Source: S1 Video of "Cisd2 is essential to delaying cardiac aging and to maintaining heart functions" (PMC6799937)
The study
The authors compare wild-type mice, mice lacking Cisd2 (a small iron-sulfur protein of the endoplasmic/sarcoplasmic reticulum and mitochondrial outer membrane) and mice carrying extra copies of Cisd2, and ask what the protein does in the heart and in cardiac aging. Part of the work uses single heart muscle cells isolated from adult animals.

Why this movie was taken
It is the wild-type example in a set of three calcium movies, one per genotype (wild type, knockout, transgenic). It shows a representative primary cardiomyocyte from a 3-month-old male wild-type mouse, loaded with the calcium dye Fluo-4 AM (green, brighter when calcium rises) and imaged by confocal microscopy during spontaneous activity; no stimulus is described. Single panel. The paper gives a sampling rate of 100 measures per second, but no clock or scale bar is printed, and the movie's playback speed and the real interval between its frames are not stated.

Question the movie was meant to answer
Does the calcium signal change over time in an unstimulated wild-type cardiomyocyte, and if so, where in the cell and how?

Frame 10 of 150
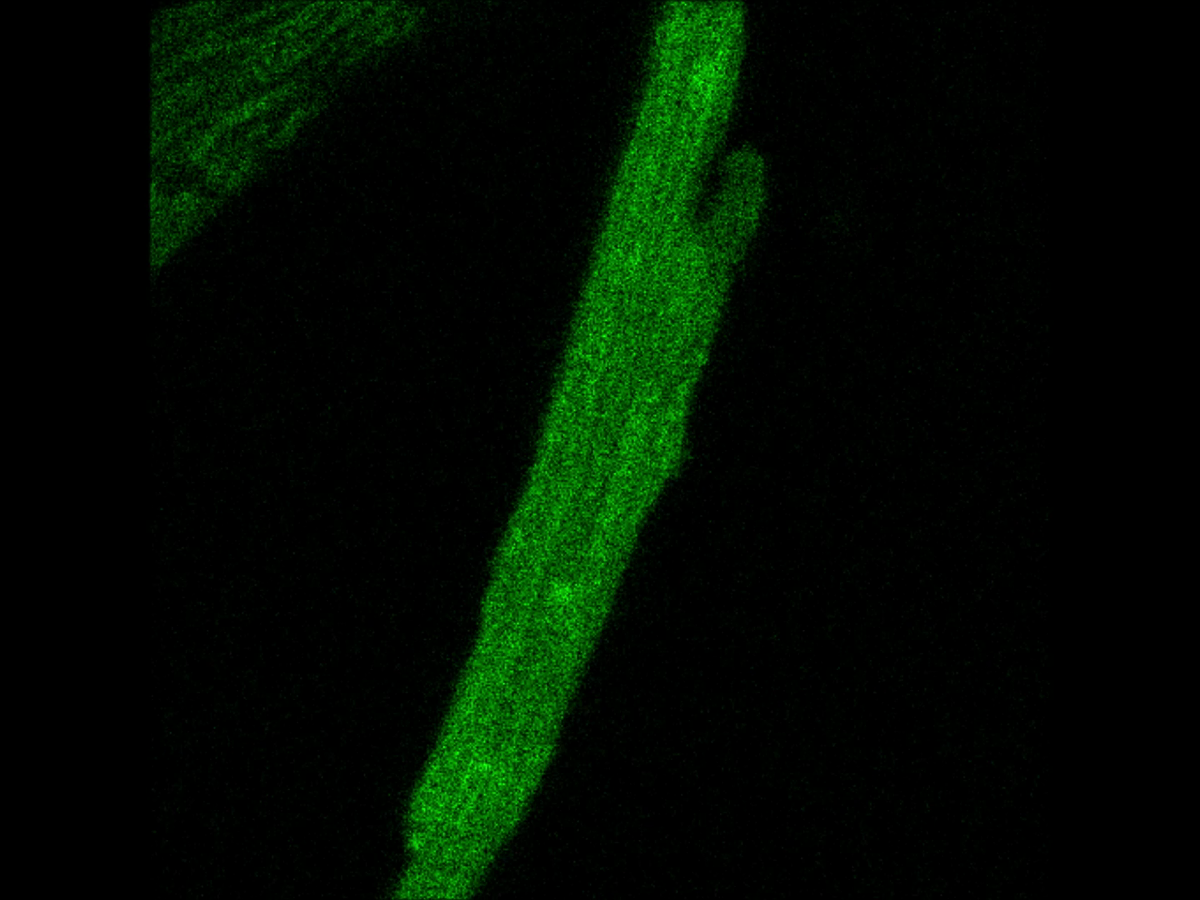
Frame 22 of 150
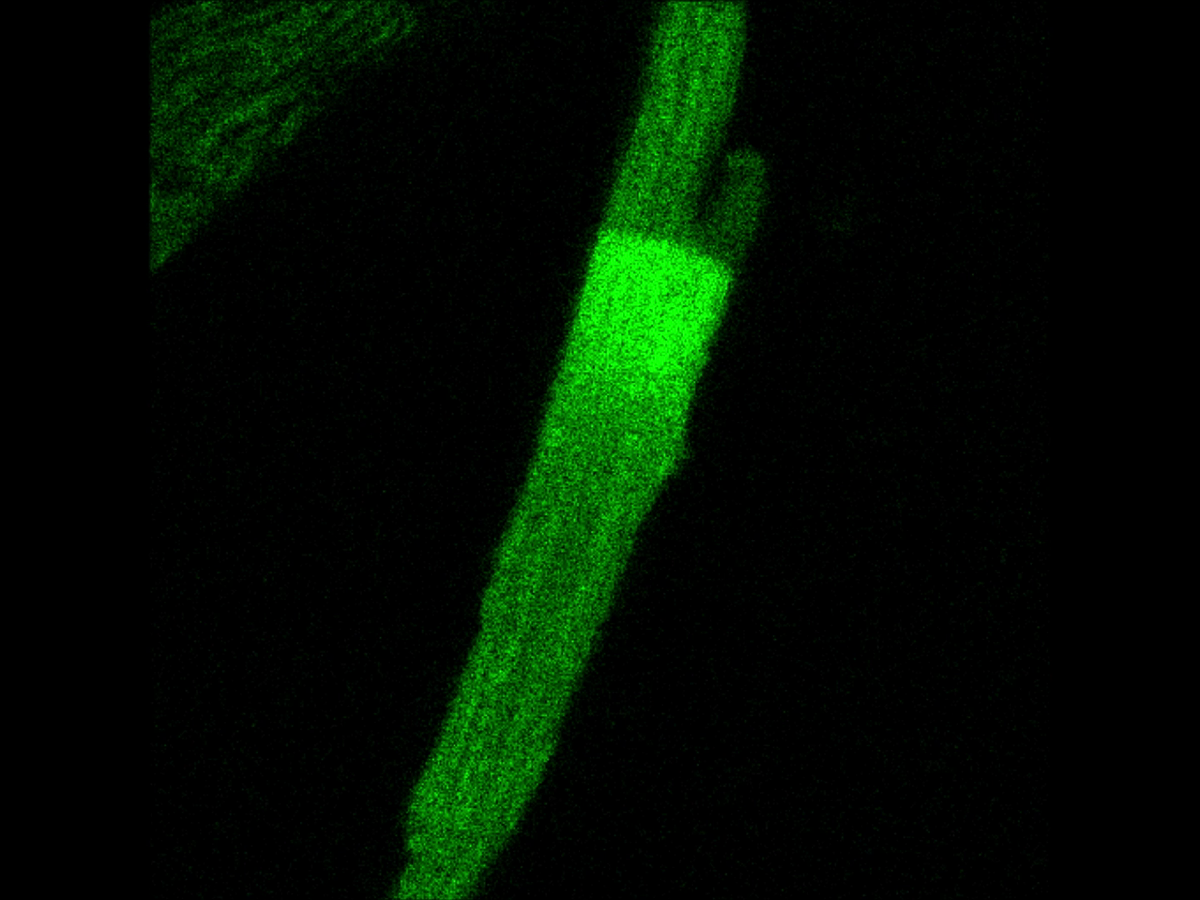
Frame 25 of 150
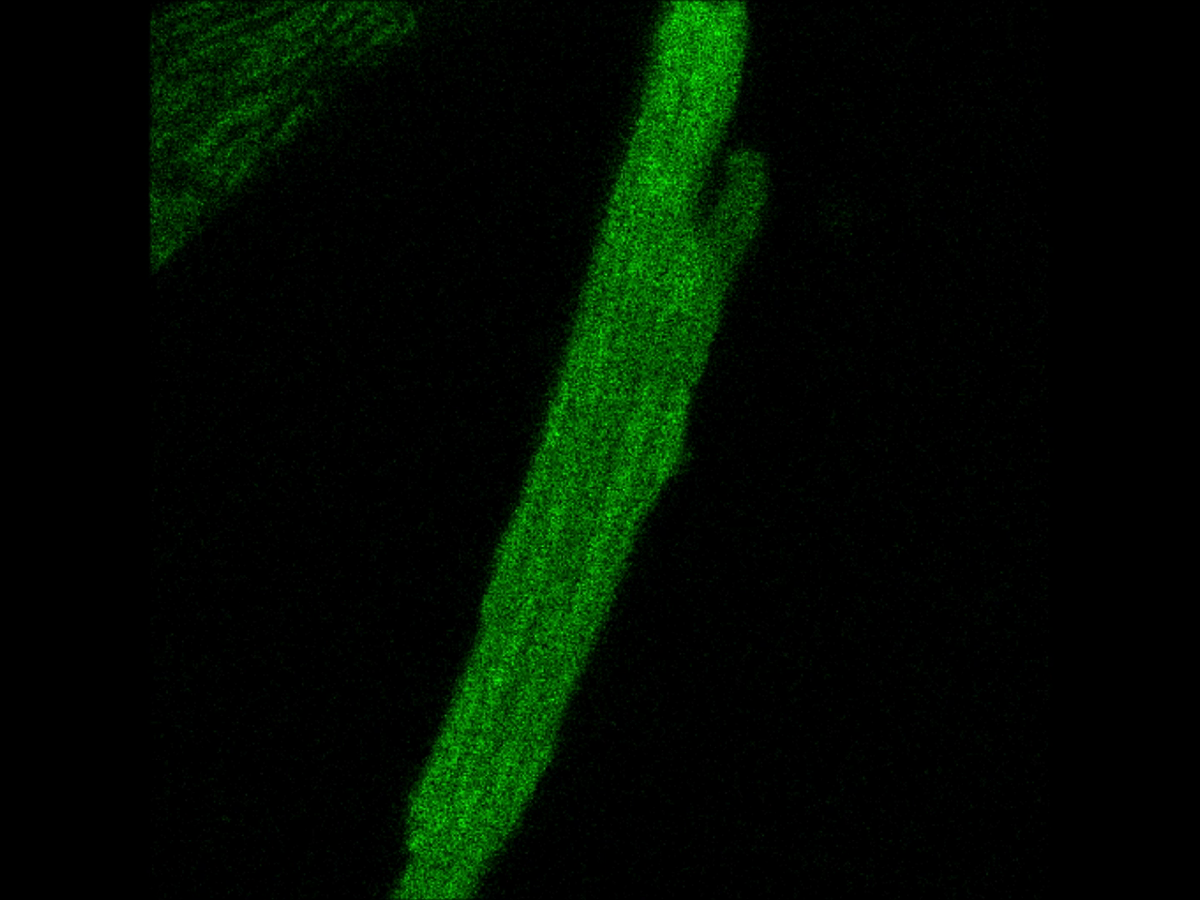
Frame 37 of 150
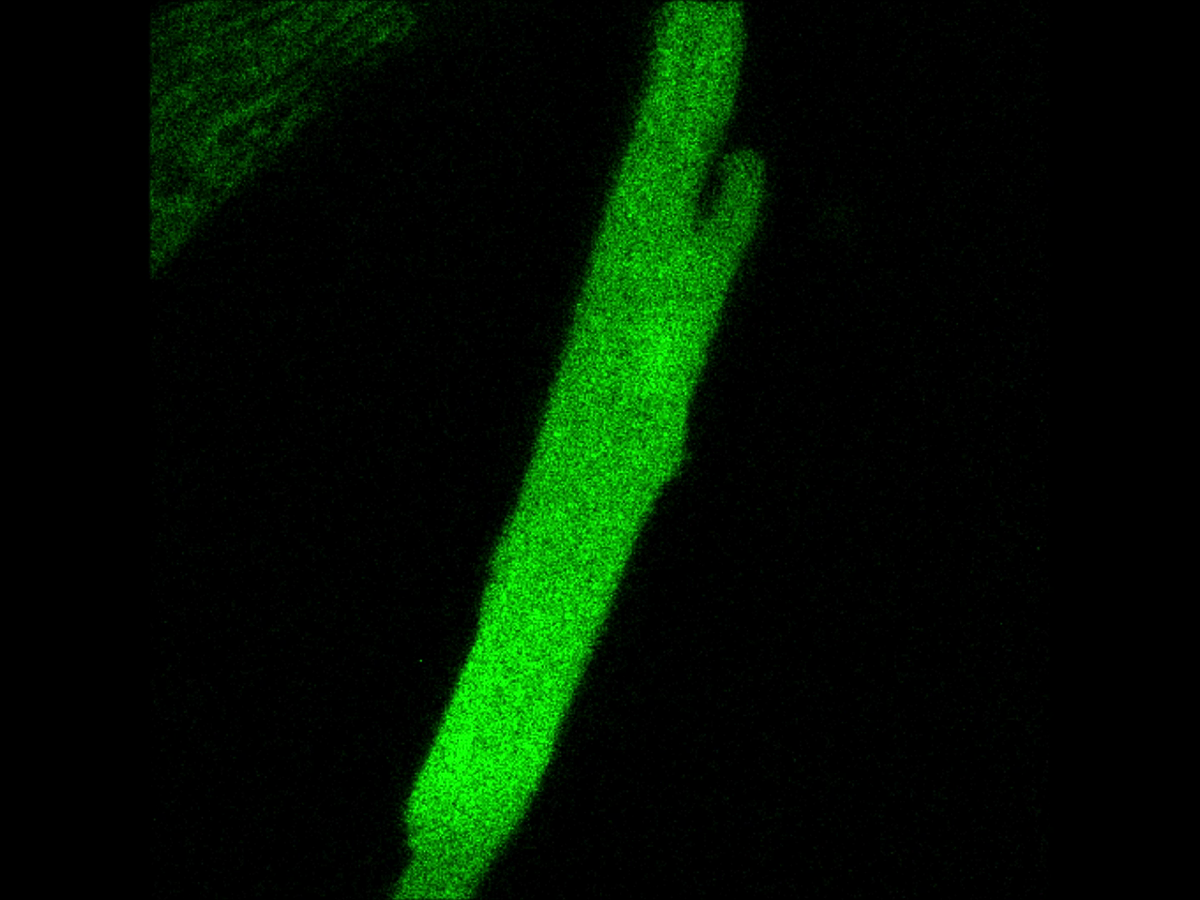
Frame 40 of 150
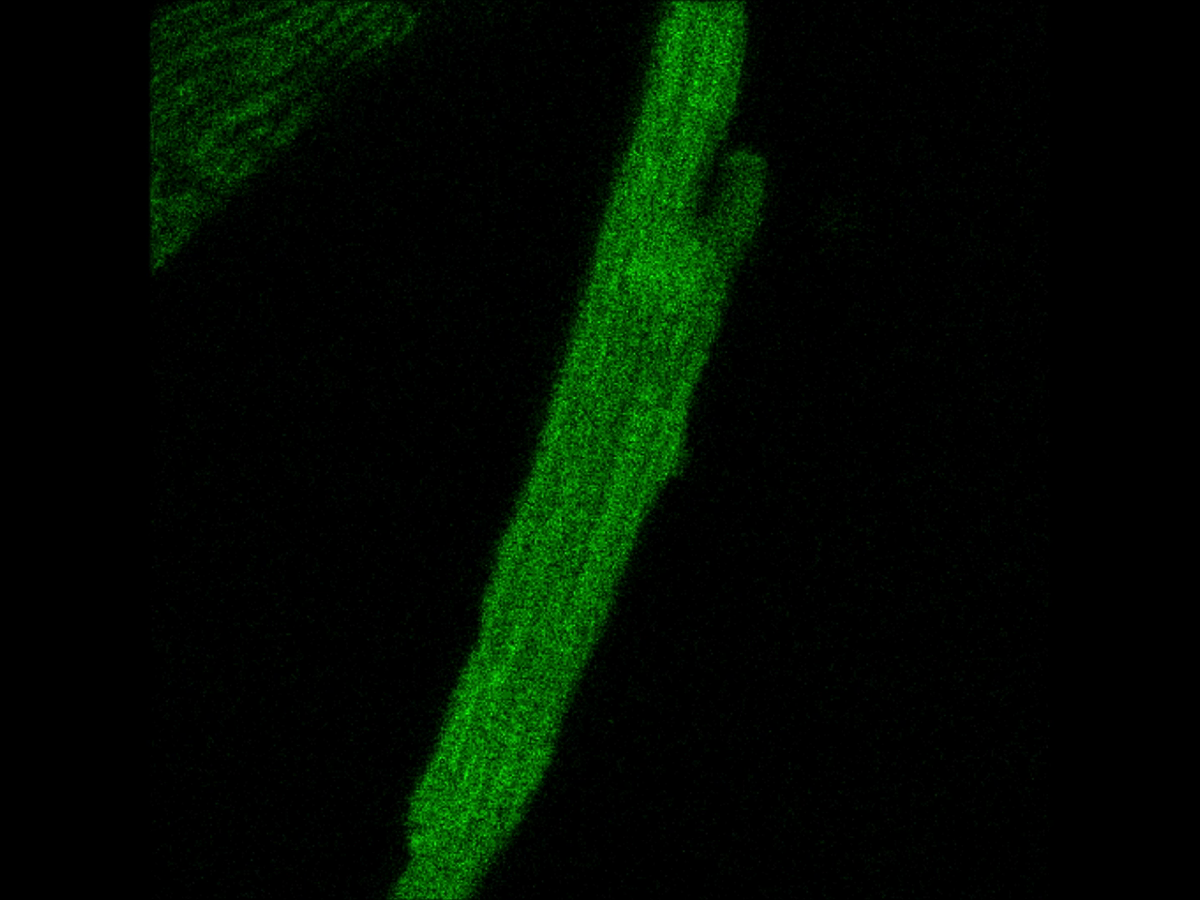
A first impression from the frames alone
The large calcium releases come at a nearly regular rhythm, wherever they start. Seen: each image is held for three frames, so frames can be counted as images. Large rises fall at images 3 (frame 7), 7-8 (20-22), 13 (37), 18 (52), 23 (67), 29 (85), 33 (97), 38 (112), 43 (127) and 47-48 (139-142). Successive spacings are about 4-6 images, mean near 5. Direction and apparent shape differ, but the spacing stays narrow. The notes treated each event separately and did not report this. Known: spontaneous release in cardiomyocytes is followed by a period of store refilling and ryanodine receptor recovery. Inference: one cell-wide recovery clock may set when the next release occurs, while local conditions choose where it starts. Limit: each rise lasts only one or two images, so a faster rhythm could be aliased.

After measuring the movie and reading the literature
One heart cell's calcium waves come fairly regularly
In one unstimulated mouse heart cell, ten large calcium rises came four to six recorded images apart, but the evenness depends on what counts as large, and the paper already plots such wave trains, which store refilling is known to pace.

A resting heart cell can release calcium from its internal store in waves. The first reader saw even spacing between large releases in this wild-type cell and suggested a cell-wide recovery clock, with local conditions choosing where each starts.

First, what speaks against it. The 4-6 image spacing appears under 13 of 77 event definitions; a looser cut-off adds partial releases at images 36 and 50 and doubles the scatter, a stricter one opens an eleven-image gap. Positions along the cell are irregular at 7 of 8 rows, partly from one-image sampling, and the knockout and transgenic cells show no significant periodicity. The tests a clock needs (store content, receptor recovery, voltage, SERCA slowing, a full-rate record) cannot be run here.

What remains is real. Frames are held in threes, leaving 50 images. Counting an event when a fifth of the rows exceed 1.2 times baseline gives ten events in one cell, with nine intervals of 4,6,5,5,6,4,5,5,4. The trace correlates with itself at lags 5 and 10 (p=0.003), and the neighbouring cell is flat. The spacing beats chance, and a refractory period of 60% of the mean plus random waiting (p=0.014), but not one of 80% (p=0.34).

'Wherever they start' is unshown. A front can be followed in 2 of 10 events, both upward, and the cell leaves the field at both ends.

Aliasing is unlikely but open. With half or all of each image interval recorded and decay of 0.2-0.4 images, simulated faster rhythms matched in at most 8% of runs; with faster decay, or with only a tenth recorded, up to 37%. The simulated true rhythm itself failed to match in some settings, which weakens the test.

The best explanation is ordinary: after a wave the store refills and its channels recover, then the next wave follows after some random delay. This is inference here but established elsewhere: waves start at a threshold store content and slower SERCA delays them (PMC8409902); control waves start randomly along the cell (PMC5852542); mouse cells wave repetitively (PMC3857829); a model gives refractory-plus-random timing (PMC3656860).

The source paper's Fig 4A plots wave trains with WT peaks about 1.3 s apart by eye; it quantifies amplitude and shortening, and a text search found nothing on wave spacing. A moderately regular wave train in one cell, already plotted in kind and already explained.

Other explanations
(1) Strict cell-wide clock, start site chosen locally: about 5%. For: CV 0.10-0.16 over 9 intervals. Against: 64 of 77 definitions do not give it; 80% refractory plus random fits; no large-wave origin seen; periodicity in 1 of 3 movies.
(2) Aliasing of a faster rhythm: about 10%. In simulations with the whole (s=1) or half (s=0.5) of each image interval recorded and decay of 0.2-0.4 images, a faster rhythm (2.5, 1.25, 0.83 images) matched in at most 8% of runs, while a true 5-image rhythm matched in up to 100%. The positive control is weak in some settings: true period 5 matched in 0% at s=1, speed 0.65 field per image, decay 0.2, and 0-7% in several others. With decay 0.1, fast sweeps and half recorded, period 1.25 matched 30%; with only a tenth recorded, 1.25 matched up to 37% and 0.83 up to 20%. Frame interval and dead time are unstated, so not excluded.
(3) Membrane action potentials for some events: about 10%. For: image 18 bright throughout. Against: spatial gradients in most events, moving fronts in 2 of 10. No voltage record.
(4) Random waves with no recovery: under 5%; p<0.0001, post hoc cut-off; the autocorrelation agrees.
(5) Flicker or gain artefact: excluded by the flat neighbour.

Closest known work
Nearest: PMC8409902 (opened in passages): waves arise at a threshold store content; slower SERCA prolongs the time to threshold and delays the wave. Same explanation; differs in measuring it under voltage clamp in another preparation, without start sites.
PMC5852542 (opened in passages): rat myocytes, control waves initiate randomly along the cell. Same: repeated waves from variable origins; differs: frequency under acidosis, no interval statistics seen.
PMC3857829 (opened in passages): mouse, Fluo-4 AM, repetitive waves about 19-23 per minute in 4 mM calcium, blocked by tetracaine. No start-site analysis seen.
PMC3656860 (opened in passages): model; after an action potential, release timing is a refractory delay plus exponential wait, many nucleation sites.
PMC6062622 (opened in passages): release times aligned after paced beats by recovery; paced tissue.
Left as new: only the interval count of this one cell.

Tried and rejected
Event-definition sweep: 13 of 77 settings give all intervals 4-6. Row-by-row intervals: irregular at 7 of 8 rows. KO and TG periodicity: not significant. Aliasing simulation: first script returned nothing; the smaller one had a failing positive control in several settings; wider rerun better but still weak at some speeds. Unrolled raster time-trace: jumps at image boundaries, so sub-image times not trusted. Striations as a ruler: no usable peak, so no speed in micrometres. S4 edge tracking: too few images.

